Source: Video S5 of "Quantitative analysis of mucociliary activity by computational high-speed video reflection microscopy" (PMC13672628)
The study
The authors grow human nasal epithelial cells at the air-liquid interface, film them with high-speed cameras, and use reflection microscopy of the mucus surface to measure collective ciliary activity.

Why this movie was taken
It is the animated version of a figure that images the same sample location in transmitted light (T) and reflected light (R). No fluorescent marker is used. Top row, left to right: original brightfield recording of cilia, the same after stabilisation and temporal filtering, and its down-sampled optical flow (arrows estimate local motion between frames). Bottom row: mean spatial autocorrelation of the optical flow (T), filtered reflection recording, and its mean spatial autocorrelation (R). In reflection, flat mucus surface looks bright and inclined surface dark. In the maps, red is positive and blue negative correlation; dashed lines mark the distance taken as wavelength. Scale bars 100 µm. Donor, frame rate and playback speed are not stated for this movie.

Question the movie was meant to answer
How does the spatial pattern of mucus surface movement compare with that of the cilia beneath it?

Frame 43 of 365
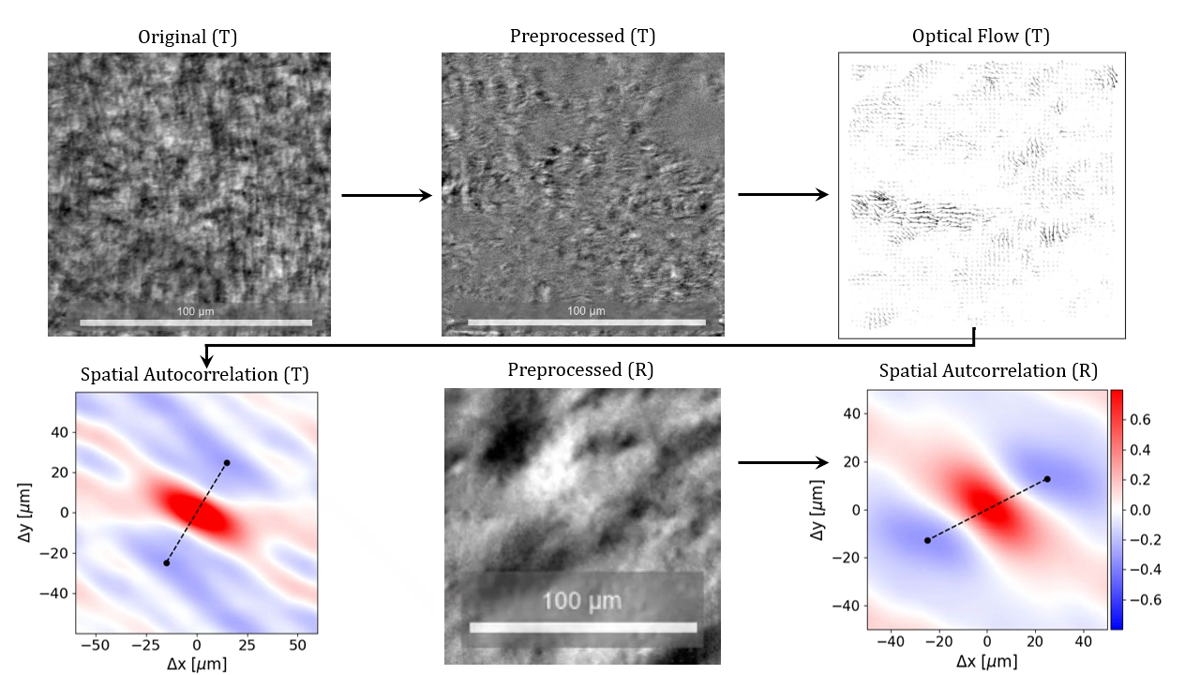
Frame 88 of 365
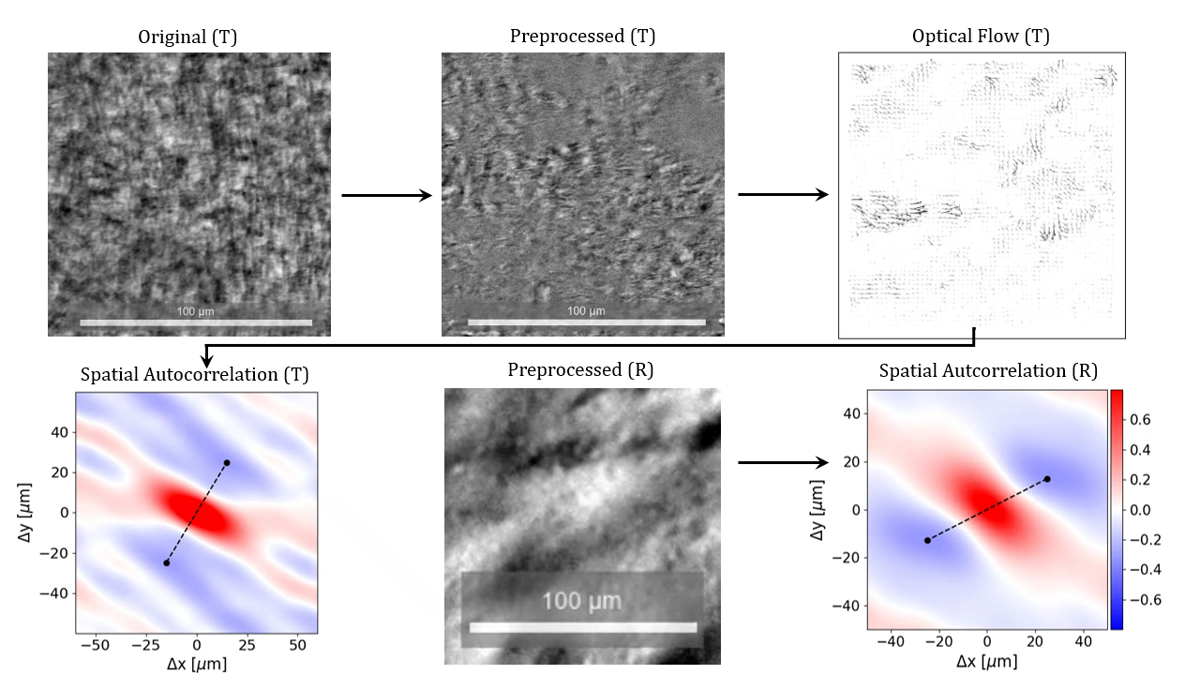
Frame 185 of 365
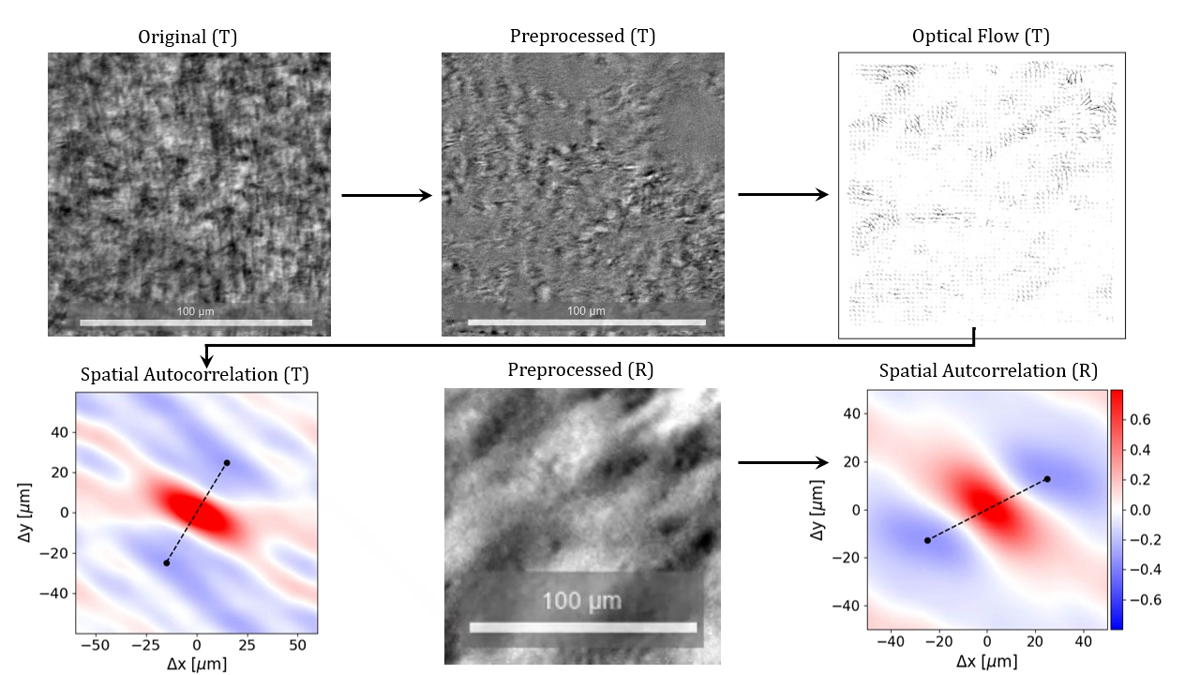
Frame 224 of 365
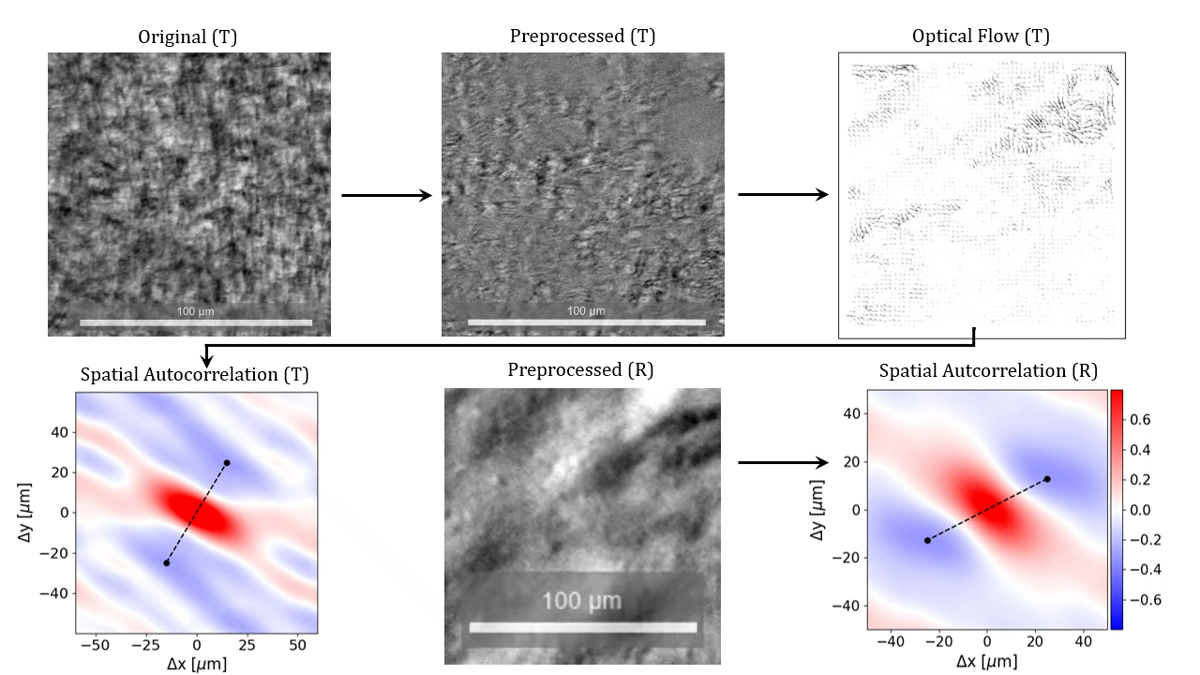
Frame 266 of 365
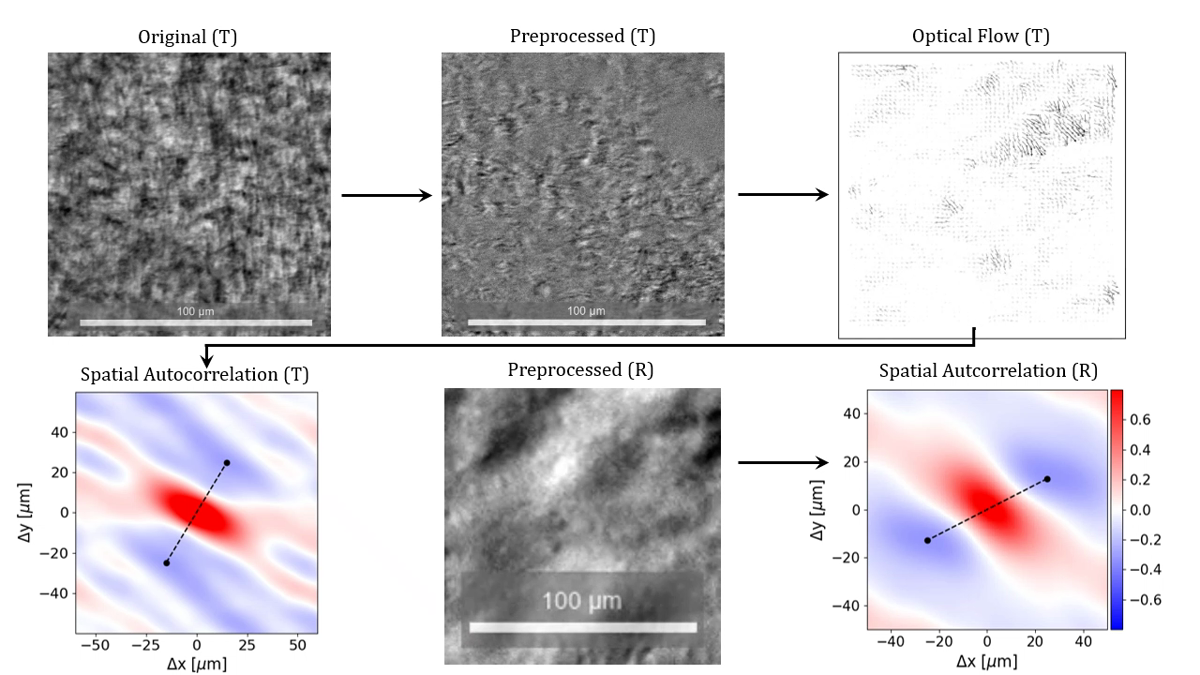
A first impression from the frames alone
The mucus patch seems to drift slowly against the ciliary rhythm, gaining about one cycle, then holds a constant relation. Seen: the ciliary strip is active in sampled frames 52, 94, 135, 177, 218-224, 266, 312 and 353. At 52 the mucus dark patch has already moved inward. At 94 and 135 it is a band further on. At 177 and 218 the upper-left site is no longer steep. By 266, 312 and 353 the steep patch and the ciliary strip appear together. From kymograph timing, the lag since the last steep phase grows from roughly 10 frames to a full cycle and then stays put for the last two or three cycles. The earlier notes saw changing pairings but not an ordered drift. Inference: local mucus may oscillate at a slightly different rate from cilia shown with it and then lock, or it may be driven by other cilia, or the two recordings may simply be asynchronous. It weakens the claim that both layers share one frequency everywhere.

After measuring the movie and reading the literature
Mucus and cilia clips were probably filmed separately
In one of one paired movies, a mucus patch does fall out of step with the cilia shown beside it, but the paper describes its cilia and mucus recordings as made one after the other, so the changing lag says little about how mucus follows cilia.

Whether S5's two layers were filmed together could not be settled from the pixels: both tests failed their positive controls. The verdict rests on the paper's protocol and on how common such drift is.

Cilia beneath airway mucus beat in waves that shape the mucus surface. The first reader saw one dark mucus patch slip against one ciliary strip, gain about a cycle, then lock.

The events exist (1 patch, 1 strip, 8 strip peaks). The strip peaks at frames 51, 94, 137, 179, 222, 266, 309 and 353; the patch is darkest at 43, 83, 123, weakly near 168-189, then 231, 273, 313 and 353. The lag grows 9, 11, 14, becomes undefined, then 33, 36, 37 and wraps to zero.

Two parts of the description fail. The large step is a fade and phase slip: near frame 172 the patch drops from about 84 to 14 grey levels and loses about 0.4 cycle. Across frames 45-344 it makes 6.67 cycles against 6.82 for the strip, so no cycle is gained. Nor does the pair lock; the lag creeps to the end. Mucus at the strip's own position also keeps drifting, though its signal is weak.

The creep fits mean periods of about 45 frames for cilia and 42.5 for mucus. This would matter for simultaneous films. But the paper recorded the two modes sequentially, about two minutes apart, for its frequency comparison, and blames delay and unequal fields for deviations. S5 is not named there, so extending this to S5 is an inference.

Such drift is also common. Half a cycle or more over frames 43-240 occurs in 4655 of 9317 cilia-mucus pairs and in 2620 of 5852 pairs within the mucus panel, which is simultaneous with itself; 1989 and 1448 of these then look steady. Two of two other mucus recordings show similar spread. Against a simple reading, cilia-cilia pairs drift less (22%), and unrelated recordings paired with these cilia give 29-42%, below the real 50%. The mucus panel is therefore the less coherent layer here; why is untested.

Local synchrony and patchy rhythm are described in the source and in zebrafish nose cilia; phase slips are known in Chlamydomonas.

Verdict: a real but mis-described lag change in one pair, best explained by comparing asynchronous recordings. It does not weaken the paper's averaged frequency comparison, which concerns means per video; S5 should not be watched as a synchronous view.

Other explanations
1. Real local frequency mismatch between mucus and the cilia below it, then locking: about 2%. Against: no locking at the reader's pair or at the strip's own position; no evidence of simultaneous filming.
2. Simultaneous filming, patch driven by cilia other than the strip: about 7%. For: the two sites are in different places and sites within the mucus layer drift apart (2620 of 5852). Against: the paper's sequential protocol, and same-position mucus also drifts.
3. Different playback or capture rates in the composite as main cause: about 4%. For: no frame rate given for S5. Against: smooth, undropped playback and broad overlapping local periods; a pure rate error is not excluded.
4. Pure reading error: about 2% as a whole, since the lag change is measured. It does apply to 'one full cycle gained' and 'stays put'.

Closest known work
Nearest: PMC13672628 (source, opened): same recordings; sequential protocol and patchwork coordination; no phase tracking. What is left as new is only the measured slip at one mucus site.
PMC9940908 (passages opened): zebrafish nose cilia form frequency patches, so synchrony is local; different tissue, no mucus surface.
PMC8827335 (passages opened): same group's reflection imaging of animal tracheas; passages read give no cilia-mucus phase.
PMC3973360 (passages opened): phase slips between two Chlamydomonas flagella of differing rates; similar in form, different system.
PMC6467870 (abstract only): coordination scales in human airway cilia.

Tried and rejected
Same-site versus other-site phase locking: cilia-mucus 0.56 versus 0.54; the control (flow versus motion in the same cilia recording) gave 0.55 versus 0.55, so the null means nothing. Median locking with mucus was slightly higher than with unrelated recordings (0.54 versus 0.50 and 0.42), which goes mildly against asynchrony but is expected from closer rhythms.
Prediction of mucus from cilia at time shifts: 0.37 at zero shift versus 0.40 from an unrelated culture, no peak at zero; control peak faint (0.64 versus about 0.60), not counted.
Unrelated-recording surrogate: drift is somewhat less frequent (29-42%) than in the real pairs (50%), so the surrogate does not reproduce the exact rate; stretch factors were set by hand.
Splices or dropped frames: not found.

